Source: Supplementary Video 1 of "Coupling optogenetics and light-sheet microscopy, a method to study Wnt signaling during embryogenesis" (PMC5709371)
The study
The authors fuse Drosophila β-catenin (Armadillo, Arm) to the blue-light-responsive plant protein CRY2 and to mCherry, and use light-sheet microscopy both to deliver blue light and to film living embryos, as a way to study Wnt signalling.

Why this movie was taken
It tests how the fusion protein responds to light in the embryo, after tests in cultured cells. A living Drosophila embryo overexpresses Arm-CRY2-mCh in a wild-type background. Single panel; red is mCherry, so it reports where the fusion protein is. mCherry is excited at 561 nm; the 488 nm blue light is the stimulus and has no colour channel here. During stimulation the whole embryo is lit at 2.5 min intervals for half an hour. A label at lower left gives the light condition ("No Light" in the first and last frames); the exact on/off schedule is not stated. The printed clock runs from 00:00 to 02:27 hr over 60 frames, about 2.5 min apart. No scale bar is visible in the frames seen.

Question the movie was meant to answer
Does the distribution or brightness of the fusion protein differ between periods with and without blue light, and if so how quickly and where?

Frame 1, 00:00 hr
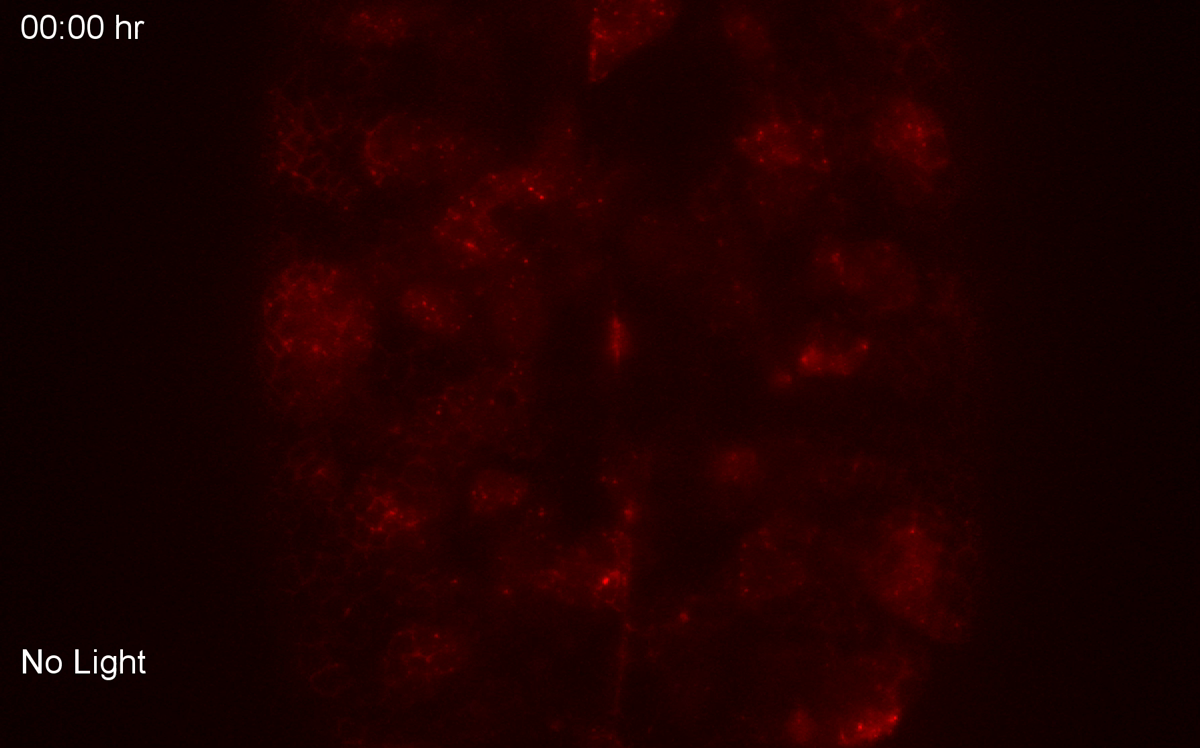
Armadillo does two jobs in the fly embryo. At adherens junctions it links E-cadherin to α-catenin, helping hold epithelial cells together. Free Armadillo in the cytoplasm is normally phosphorylated by the Axin/APC/GSK3 destruction complex and degraded, unless Wingless, the fly Wnt, blocks that complex, in which case it accumulates and enters nuclei to activate targets with TCF. Here each fusion molecule also carries CRY2, which, from other work, self-associates within seconds of blue light and separates over minutes in darkness. The 561 nm light used to see mCherry should barely excite CRY2, so imaging can proceed without triggering the switch. The experiment asks whether blue light redistributes Armadillo, or changes its level, and whether darkness reverses this.

In this starting dark state, the embryo holds modest, uneven amounts of the fusion. Some cell groups show fine, net-like outlines, consistent with junctional Armadillo, while others carry scattered puncta; an elongated accumulation lies along what is probably the midline. I see no clear nuclear enrichment. The patchiness may reflect uneven expression or tissue folding through the light sheet. Puncta already present could be junctional spots, vesicles or overexpression aggregates, so puncta alone will not prove a light response; they must increase with light.

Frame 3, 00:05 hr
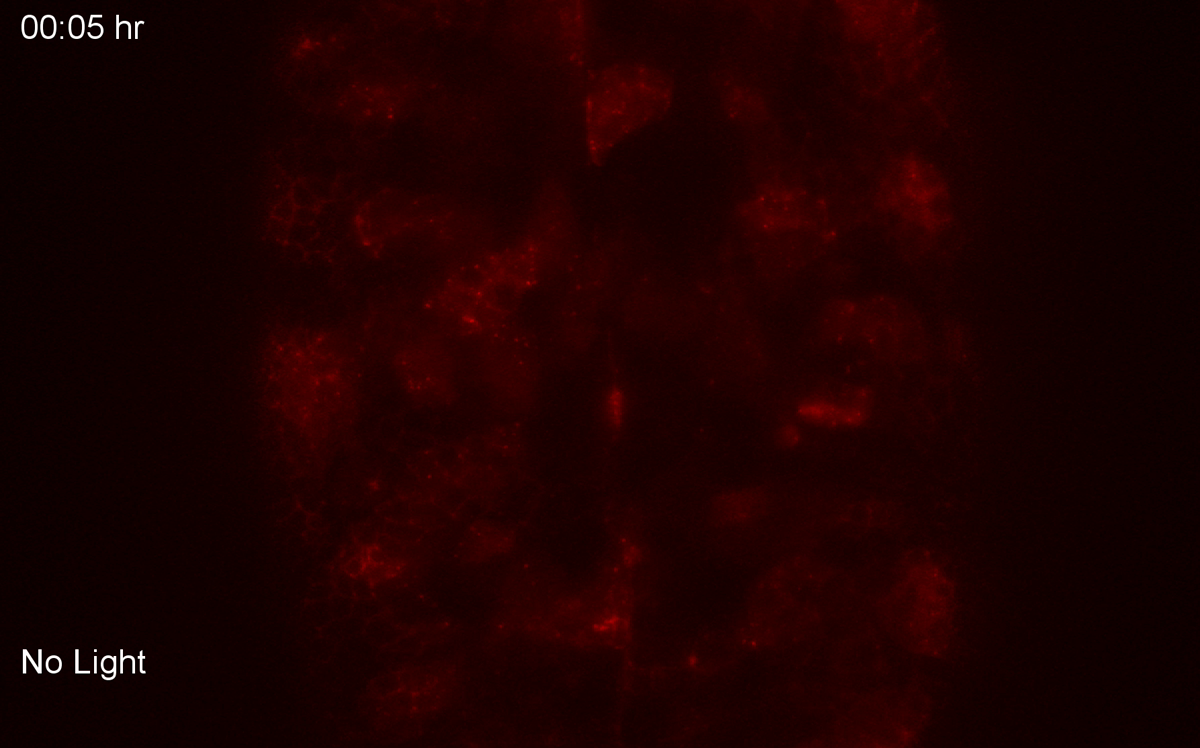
The embryo's tissue is moving along its long axis, and in darkness some of the fusion's puncta fade. Cell groups on both sides of the midline travel in the same direction over both intervals, and so does the elongated midline accumulation. The advance is uneven: groups at the trailing end move nearly twice as far as those at the leading end, so the visible tissue shortens by about 7% along this axis while the flanks move apart by about 4%. That argues against simple whole-embryo drift and suggests morphogenesis, possibly germ-band retraction, with rolling adding a sideways drift.

Armadillo keeps its fine cell outlines, with no obvious nuclear gain, but bright puncta fall by about 15%. Spot contrast drops in about half of the moving tissue and rises in only about a fifth, while total signal holds level. Cells leaving the sheet could explain part of this; a slow dispersal of clusters already present is another possibility. With no blue light, this sets the baseline: any response must be judged in tracked cells, not fixed positions.

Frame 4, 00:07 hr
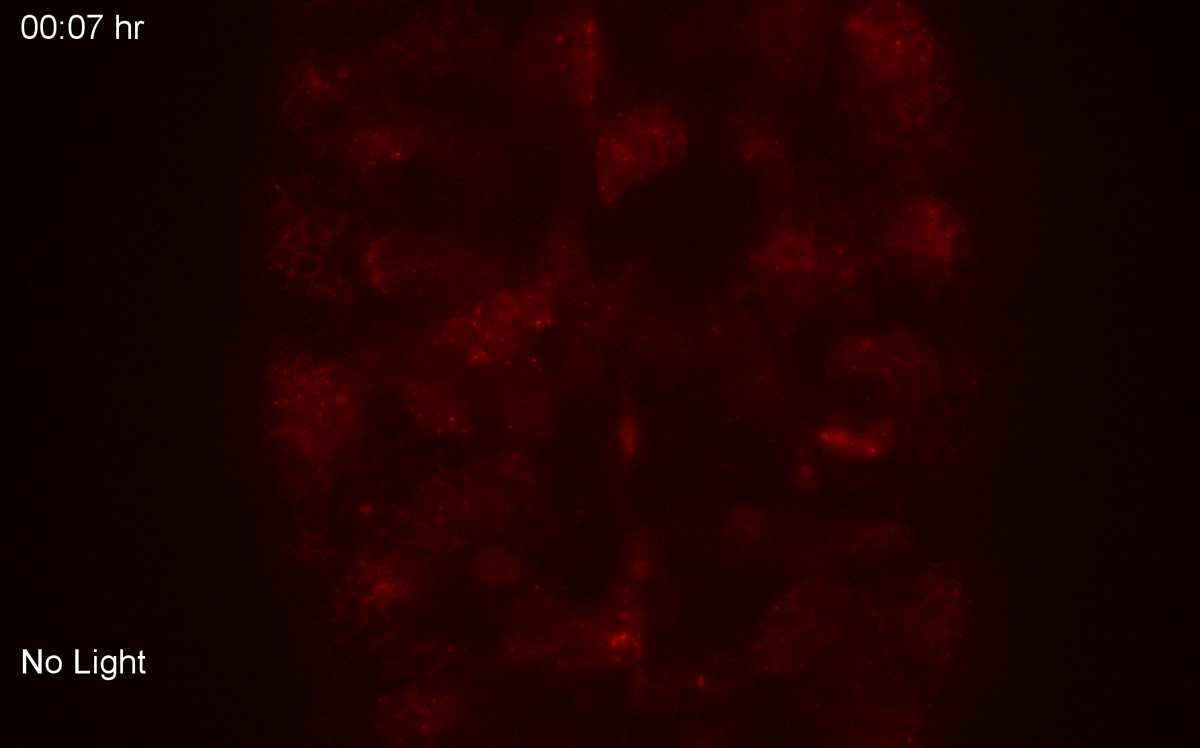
The embryo's tissue keeps shortening along its long axis in the dark, so the movement is sustained rather than a brief twitch. The patch beside the midline at the trailing end again travels about twice as far as the groups at the leading end, and the cell groups between them move by intermediate amounts. The tissue shortens by about 5% and widens by nearly 2%. It also deforms locally: that patch becomes rounder, and the compact bar on one flank tilts as its outer end advances. Cell rearrangement or shape change during morphogenesis, possibly germ-band retraction, could produce this; the common sideways drift suggests some rolling too.

Armadillo travels with the cells, and its puncta thin a little further. Lateral groups keep their fine outlines, probably junctional, and the midline accumulation persists. One group near the midline looks more diffuse with a few puncta. Losses only modestly outnumber gains in the moving tissue, so shifting focal depth could still account for this interval alone, but its direction continues the earlier fading. Nuclear enrichment remains unresolved.

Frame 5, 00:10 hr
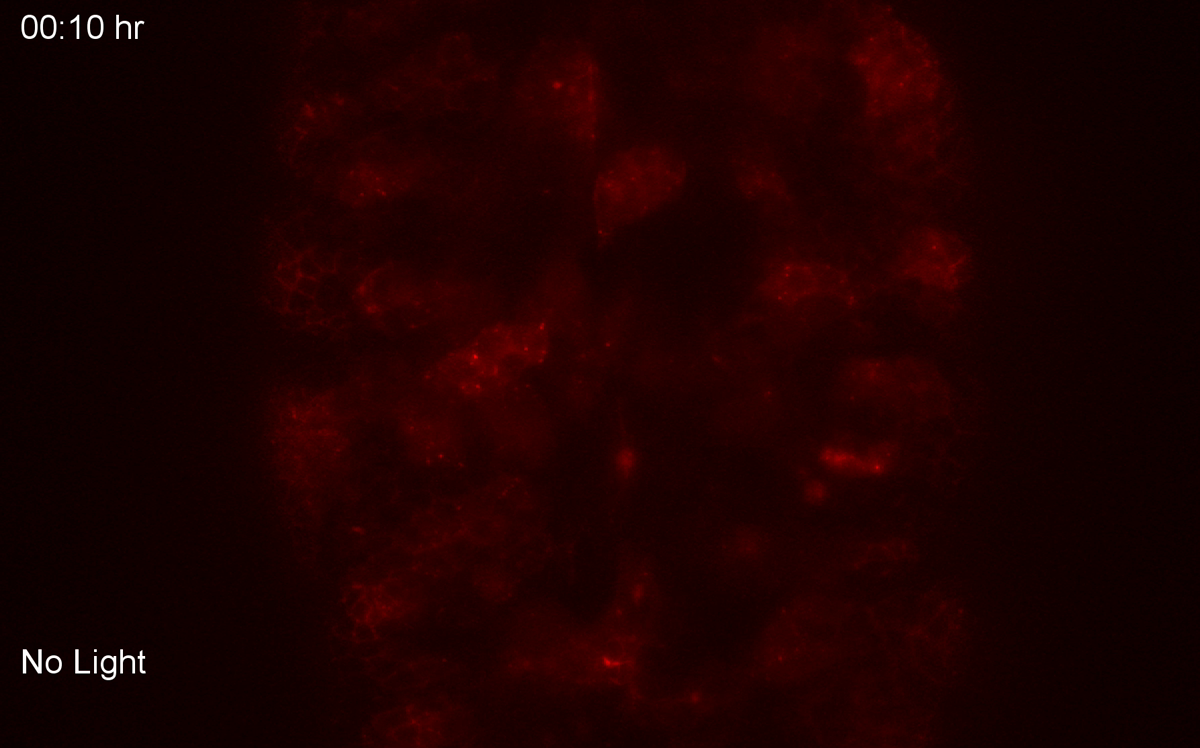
The embryo's tissue is still shortening along its long axis in the dark, by about 4% in this interval, and it widens by about 2%. The cell groups nearest the trailing end again move about twice as far as those ahead, while the two flanks shift outward in opposite directions, away from the midline. Shortening paired with widening is what cell rearrangement or shape change would produce, and in fly embryos germ-band retraction shortens the trunk this way. The flanks are not matched, though: one lags the other at the same level, so some rolling or tilt probably contributes. The elongated midline accumulation also becomes more compact, either because it is squeezed along the same axis or because the sheet crosses it differently.

Armadillo's puncta continue to decline. One lateral group has sharper polygonal outlines, and the group near the midline has clearer edges and a few brighter puncta, but spots are lost from nearly twice as much of the moving tissue as gains them, and tracked puncta drop by about 14%. Focal depth explains the mixed details less well than a shared slow loss.

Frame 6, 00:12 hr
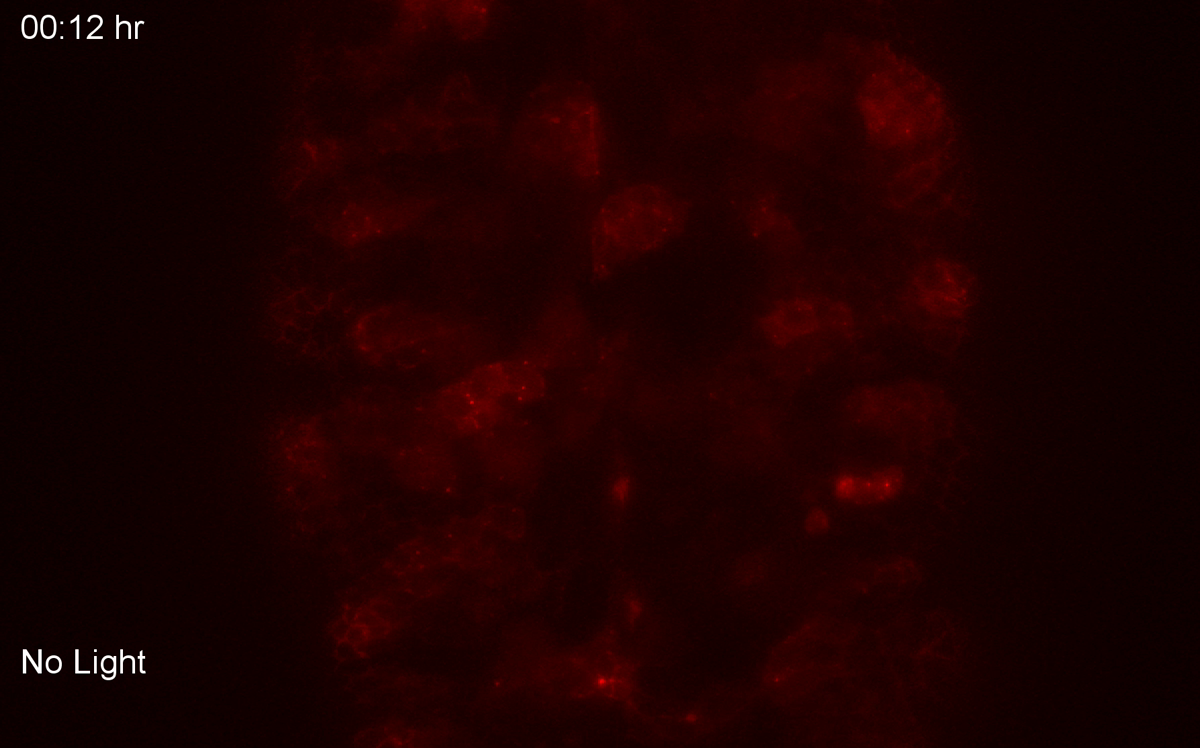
The embryo's tissue keeps compressing along its long axis in the dark. Groups near the trailing end and mid-trunk advance almost twice as far as those near the leading end, and a new group of expressing cells enters behind them. The sideways spreading continues: the flanks again shift outward in opposite directions, and the tissue widens by nearly 3% as it shortens by about 4%. Rolling would carry both flanks the same way, so it cannot be the whole cause; retraction-like shortening with widening fits better, although tissue at the two ends also slides sideways unequally, so some bending contributes.

Armadillo is still leaving its puncta, not clustering. The midline patch loses spot contrast, one lateral group's polygonal outlines fade, and tracked puncta fall by almost a fifth, while total signal barely changes. A group on the opposite flank now forms a ring around a darker centre, probably a different optical section through curved tissue. Loss in so many groups at once, without loss of the protein, is what slowly dispersing clusters would give. A light response will have to appear across many cell groups and persist.

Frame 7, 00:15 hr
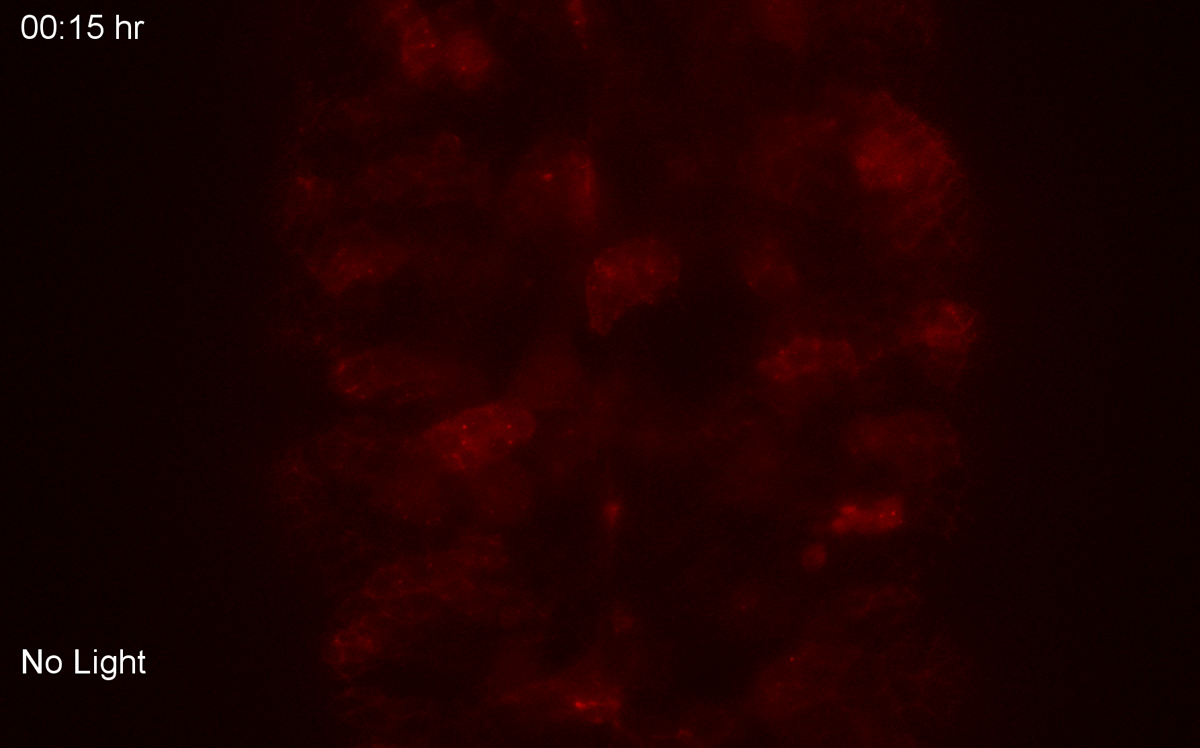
The embryo's tissue is still compressing along its long axis in darkness: groups near the trailing end advance more than twice as far as those at the leading end, with mid-trunk groups in between, shortening the visible trunk by nearly 6%, the steepest so far. It also widens by about 3%, so the spreading is steady, even though everything near the midline drifts toward one flank, which rolling or tilt would add. Shortening and widening together fit germ-band retraction, which no marker here confirms.

Armadillo's puncta keep thinning, and the bright ones now number fewer than half of those at the start. The ring-like flank group fills in, supporting my view that it was an optical section, and the compact bar loses the brightness it had just gained. The trailing flank group turns more diffuse, while the midline patch keeps scattered puncta and its lower edge becomes concave. The haze and outlines remain, so the fusion is redistributing more than disappearing. The fading over about 15 minutes could be CRY2 clusters from light met before the movie relaxing in the dark, though that is a guess.

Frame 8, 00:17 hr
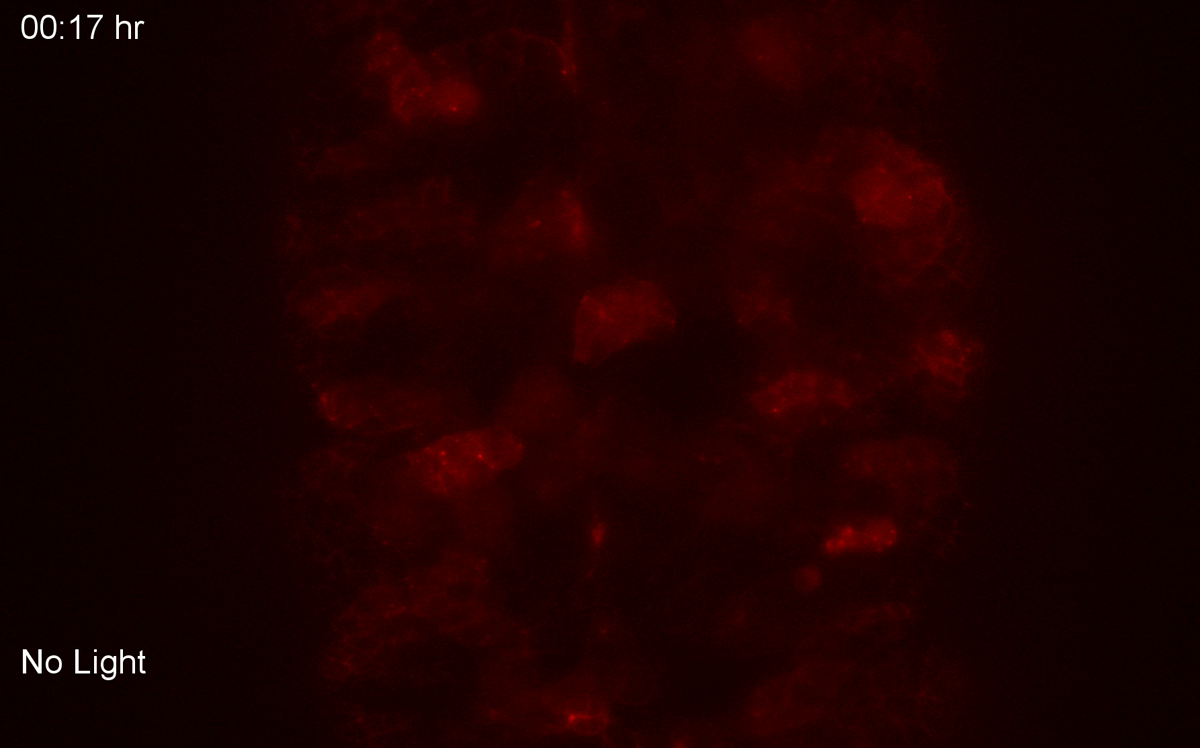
The embryo's tissue goes on compressing along its long axis in darkness, but about a fifth more slowly, with groups near the trailing end still advancing more than twice as far as those at the leading end. The steep gradient shows that cells are still crowding together, not just drifting. The midline structures and one flank shift sideways together while the opposite flank hardly moves, so the tissue widens by 2 to 3% on top of a common drift that rolling would explain. Germ-band retraction still fits but is unproven.

Armadillo's puncta loss now levels off: gains nearly balance losses across the moving tissue, as if most of the clusters able to disperse had done so. The midline patch loses puncta and becomes more uniform, and its concave lower edge straightens; meanwhile a lateral group across the midline gains sharper puncta. Fine outlines, probably junctional, become clearer around the large trailing flank group and between the trailing midline and a neighbouring group. These mixed changes suggest cells entering and leaving the sheet, and nuclear enrichment remains unresolved.

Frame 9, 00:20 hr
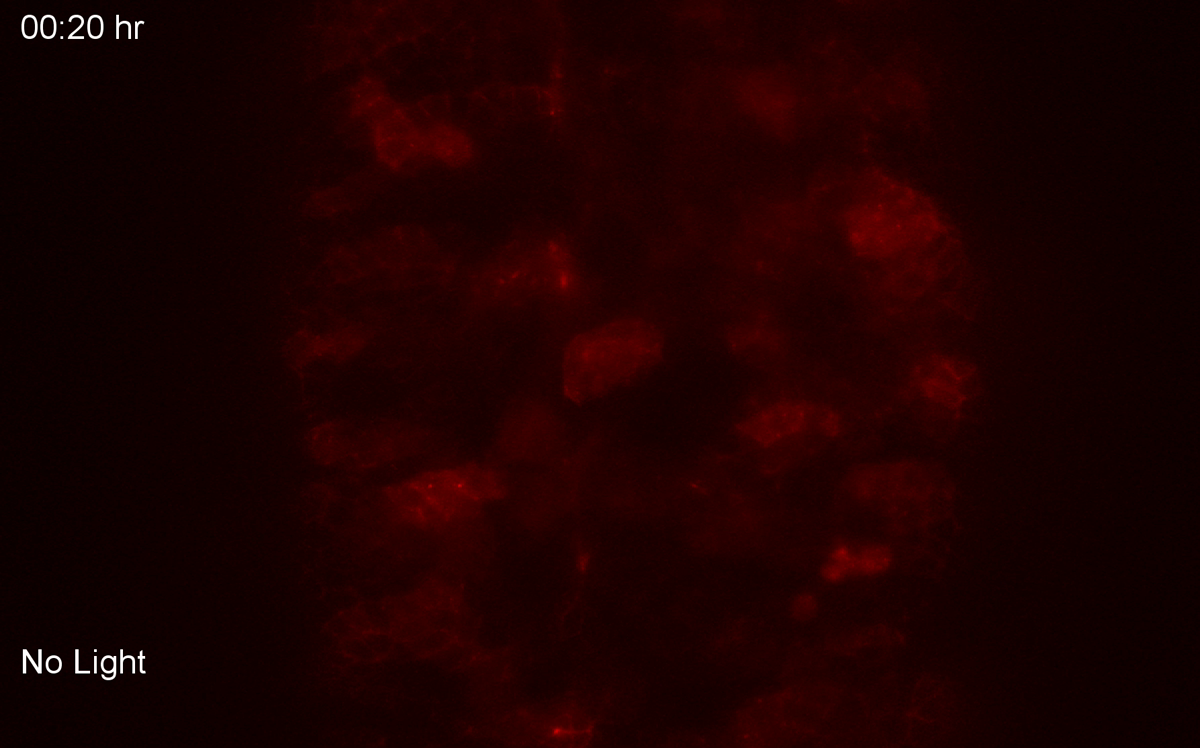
The embryo's tissue keeps shortening along its long axis in darkness, and it advances at least as fast as at 00:17. Groups near the trailing end and the mid-trunk move about twice as far as those at the leading end. One flank now clearly outruns the other at similar levels, and the midline structures drift toward that faster flank, while the far edge of the opposite flank shifts sideways much less. So the tissue is shearing as it compresses, and it widens by about 3% as well. Germ-band retraction remains possible, but rolling probably adds to this asymmetry.

Armadillo still shows no embryo-wide redistribution. A group beside the midline gains bright puncta and a short rod along its medial border, but the trailing flank group loses its brightest spots and the central patch keeps its diffuse signal. Fine outlines, probably junctional, enter with new cells at the trailing end. Local concentration of junctional Armadillo is possible; a changed optical section is more likely than CRY2 clustering.

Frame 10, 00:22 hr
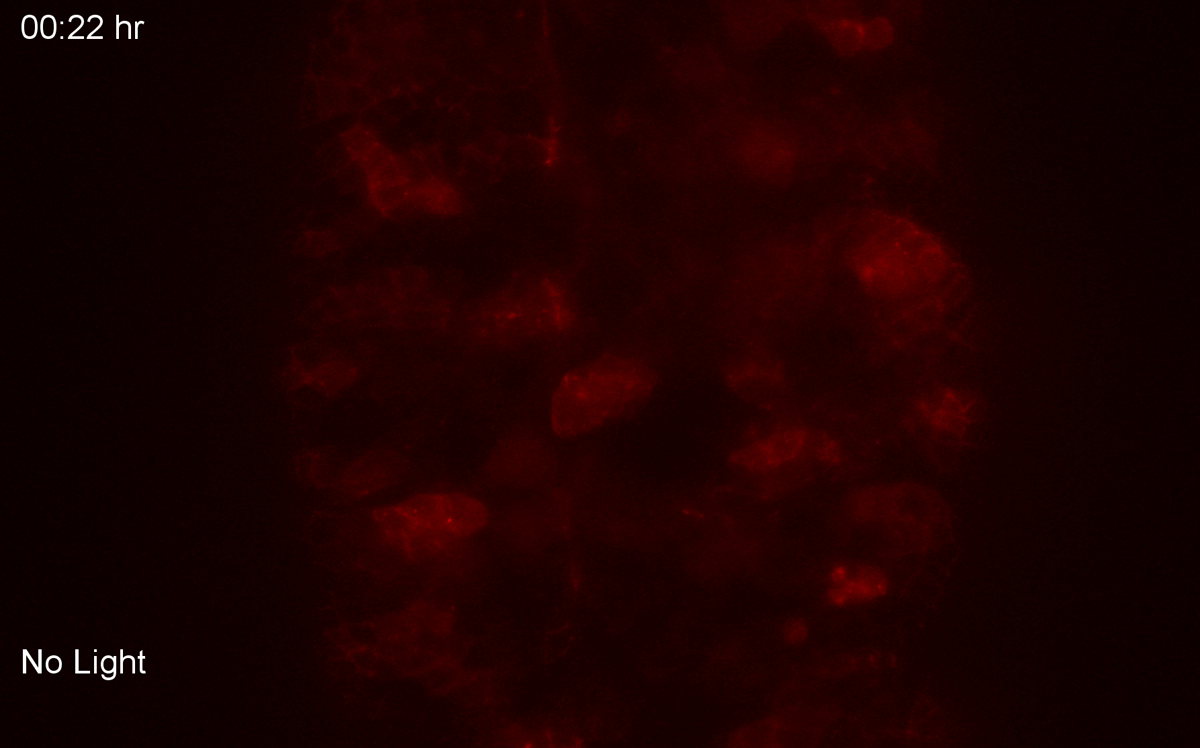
The embryo's tissue keeps compressing along its long axis in darkness, with the same graded motion as before: cell groups and the midline near the trailing end advance about 40 units, mid-trunk groups 22 to 30, and those toward the leading end about 15 to 20. The lengthwise lead of one flank at 00:20 does not persist, since both flanks now advance similarly at comparable levels; that weakens the case for steady twisting. The midline structures and medial groups still drift toward one flank, so some rolling remains likely. Retraction-like shortening fits, but is unproven.

Armadillo again shows no shared redistribution. The short rod beside the midline blurs into a fainter line, which argues against stable local accumulation, while the central patch gains a few puncta. The group on the flank below it loses puncta and looks smoother. A thin line of fusion enters along the trailing midline, possibly aligned junctions at a fold. These opposing changes fit shifting optical sections better than CRY2 clustering.

